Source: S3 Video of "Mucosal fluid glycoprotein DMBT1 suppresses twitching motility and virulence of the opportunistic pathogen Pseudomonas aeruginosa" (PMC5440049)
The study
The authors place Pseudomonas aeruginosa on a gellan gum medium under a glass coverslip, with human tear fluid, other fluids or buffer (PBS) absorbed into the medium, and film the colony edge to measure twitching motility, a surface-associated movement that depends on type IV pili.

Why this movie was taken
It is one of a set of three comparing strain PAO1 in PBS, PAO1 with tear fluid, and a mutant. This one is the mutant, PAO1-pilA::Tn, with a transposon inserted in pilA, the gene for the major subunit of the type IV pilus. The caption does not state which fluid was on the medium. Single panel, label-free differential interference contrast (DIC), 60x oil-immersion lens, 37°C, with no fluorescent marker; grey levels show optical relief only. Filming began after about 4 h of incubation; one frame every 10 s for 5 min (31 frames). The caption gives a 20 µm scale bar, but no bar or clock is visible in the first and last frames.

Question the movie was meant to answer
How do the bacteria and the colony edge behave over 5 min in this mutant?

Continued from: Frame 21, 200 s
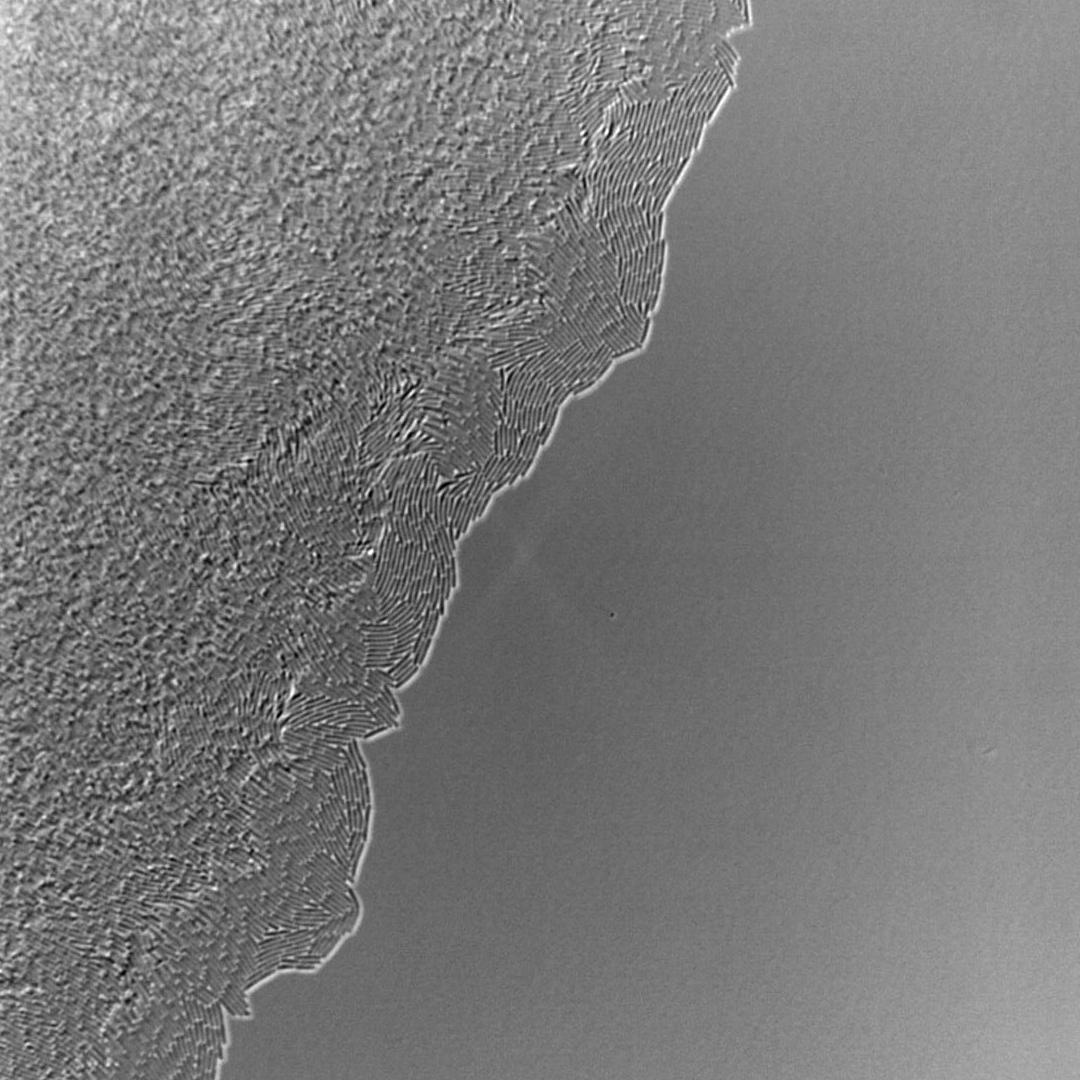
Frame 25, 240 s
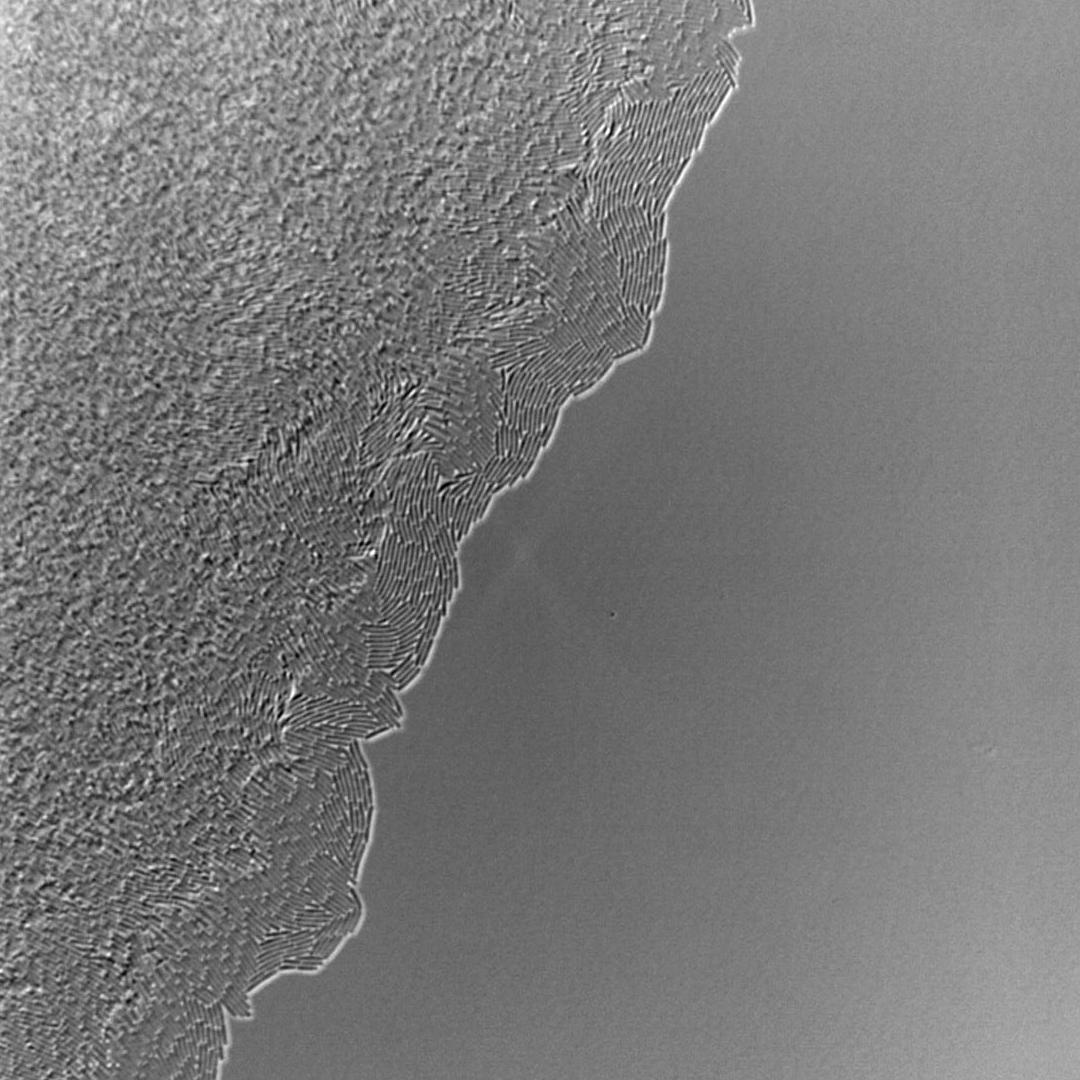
The mutant colony is still expanding only by slow collective creep. The lobes and the projecting group advance by another quarter of a micrometre or so, and the junction from which that group fans out moves roughly half as far as its tip, again showing that the rim stretches outward. The speck ahead has drifted slowly through the movie, by about 0.3 µm and mainly parallel to the front, so stage drift contributes little to the advance.

The edge advances at roughly 0.35 µm per minute, against about 2–4 µm per minute for rafts of PAO1 on PBS in the companion film. The stretch also gives a rough growth rate. Between the junction and the tip, where most rods point outward, the projecting group has lengthened by about 5–6% since 20 s. If elongation causes all of it, the rods double in about 45 min, a plausible rate for bacteria at 37°C. At that rate several percent of the cells should have divided by now. Daughters usually stay end to end at first, so those divisions could add cells without visibly disturbing the packing. This may be why most neighbours stay together while the colony grows, though I did not follow any division.

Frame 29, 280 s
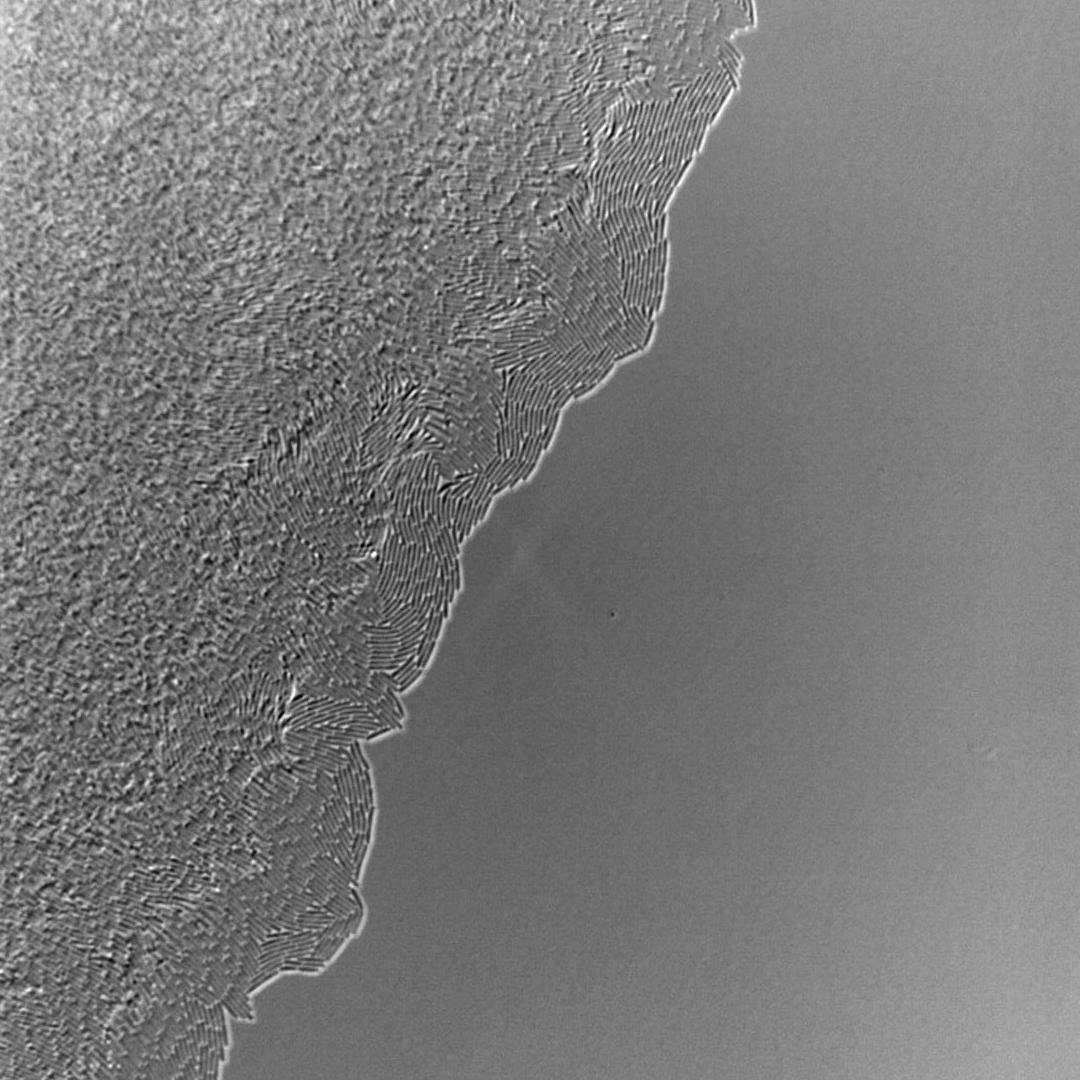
The mutant colony ends this interval spreading by slow collective creep with no visible twitching. The lobes and the projecting group gain another quarter of a micrometre, while the speck ahead hardly moves, so stage drift is an unlikely explanation for this advance. Between 250 and 260 s a small gap between rod ends closes where two patches meet behind the front, a brief local adjustment that leaves the margin intact.

The nearly intact packing also shows what does not need functional pili; the same group reports that this mutant lacks pili and twitching (PMC6739395). Rods without pili still align side by side and stay together as a continuous sheet. Steric contact between elongating rods probably sets the alignment, while the tight space under the glass, and perhaps secreted matrix, keeps them together. What appears to be missing is sustained pulling that would carry cells past their neighbours and away from the edge. Because the fluid on the medium is not stated, this movie alone cannot say how tear fluid affects these cells.

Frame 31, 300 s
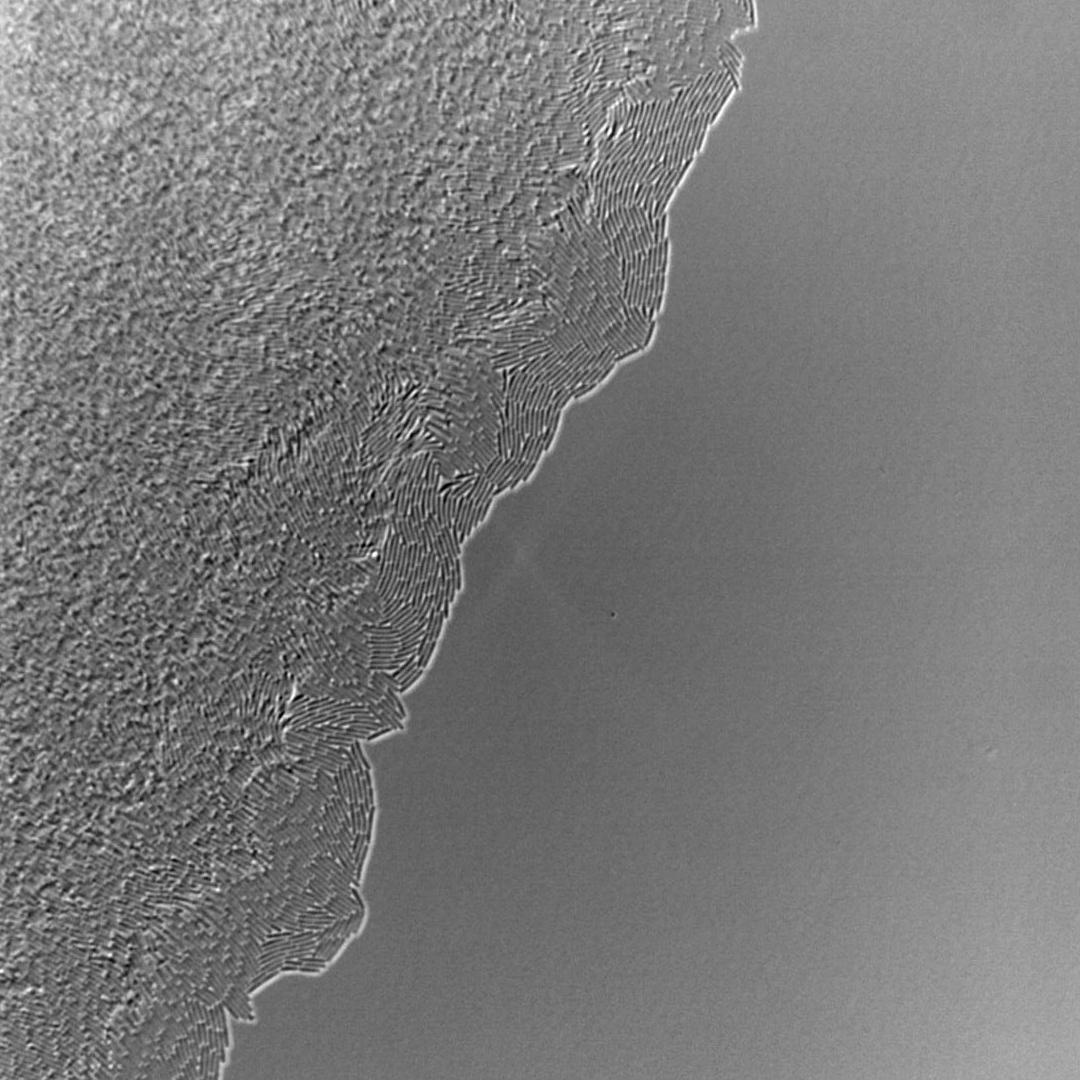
The mutant colony finishes the movie still spreading by slow creep, with no visible twitching. In these last 20 s the lobe margins and the tip of the projecting group move outward by only about a tenth of a micrometre, while the speck ahead and the junction behind that group hardly move. The rods keep their neighbours, and none leaves the front.

Over the full 5 min, then, the front advances by about 1.7 µm, a little over two cell widths, as a connected sheet that rearranged only briefly and locally. The bare medium ahead extends the point to the earlier 4 h: it carries no outlying cells or rafts, as expected if the population lacked working pili throughout. Growth remains the likeliest source of the residual spread, but it is inferred. Following single rods through division, or blocking growth, would separate it from surfactant-aided sliding or matrix swelling. Attributing the lost motility to pilA itself would also need comparison with PAO1 in the same fluid and, ideally, restoration of the gene.

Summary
*P. aeruginosa* normally spreads between gel and glass by twitching: type IV pili extend, attach and retract, pulling cells forward. The pilA mutant lacks pili in other work from the group (PMC6739395), leaving growth, passive pushing and perhaps surfactant-aided sliding.

At 0 s, after about 4 h of incubation, the colony already has an unbroken, lobed front with no cells on the bare medium. After refocusing, packed rods in aligned patches are clear at the rim, most of them parallel to the margin. From 20 s to 300 s the front creeps outward as a connected sheet by about 1.7 µm, a little over two cell widths, or roughly 0.35 µm per minute. A speck ahead drifts only about 0.3 µm, mainly parallel to the front, so stage drift does not explain this. The movement fades over about 30 µm behind the margin, so the rim is stretching. I see no rod leave the front or swim, but the packing slips locally: at 30–50 s rods at a shallow notch swing outward and their neighbours slide in, and smaller adjustments follow. Summed rod elongation is the likeliest driver, but single rods were not followed through division.

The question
The mutant shows no visible twitching for 5 min: its edge stays a continuous, packed sheet and advances by slow collective creep with brief local slips. Comparing 20 s with 300 s shows this best, because focus matches and the speck gives a reference. In the companion film of PAO1 on PBS, separate rafts advance about 2–4 µm per minute and cells part and rejoin.

The movie answers clearly how the resolvable edge behaves. It answers only partly why. Lost pilus function fits, but PAO1 with tear fluid, in its companion film, also forms a compact, slowly creeping sheet, so this appearance marks lost twitching rather than the pilA mutation itself. Because the fluid here is unstated, attribution to pilA needs PAO1 in the same fluid and gene restoration. Motion among the stacked, poorly resolved interior cells cannot be judged cell by cell.

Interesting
1. The packing yields in sudden steps. At 30–40 s the outermost rods at a shallow notch swing by roughly 10°, and by 50 s the neighbouring row has slid about 0.3 µm, which largely fills the notch while deeper ones persist. Growth may store stress that a free corner then releases. The slip is clear, its cause uncertain; film faster, with and without growth inhibition.

2. The sheet expands by about 4–7% in area over 280 s across the outer 30 µm, almost all of it outward. If rod elongation causes this, doubling takes around 50 min or somewhat longer, less if some growth goes into stacking. The projecting group, whose rods fan outward, advances more than the average margin, about 2.2 µm, perhaps because its rods turn elongation directly into advance. Moderate confidence; test with single-cell tracking over several generations.

3. Strong relief persists where some patches meet, including behind the projecting group. Rods there may be tilted or stacked where alignment fails, relieving growth pressure out of the plane. Low confidence, since DIC does not measure height; test with membrane-stained confocal stacks and varied confinement.

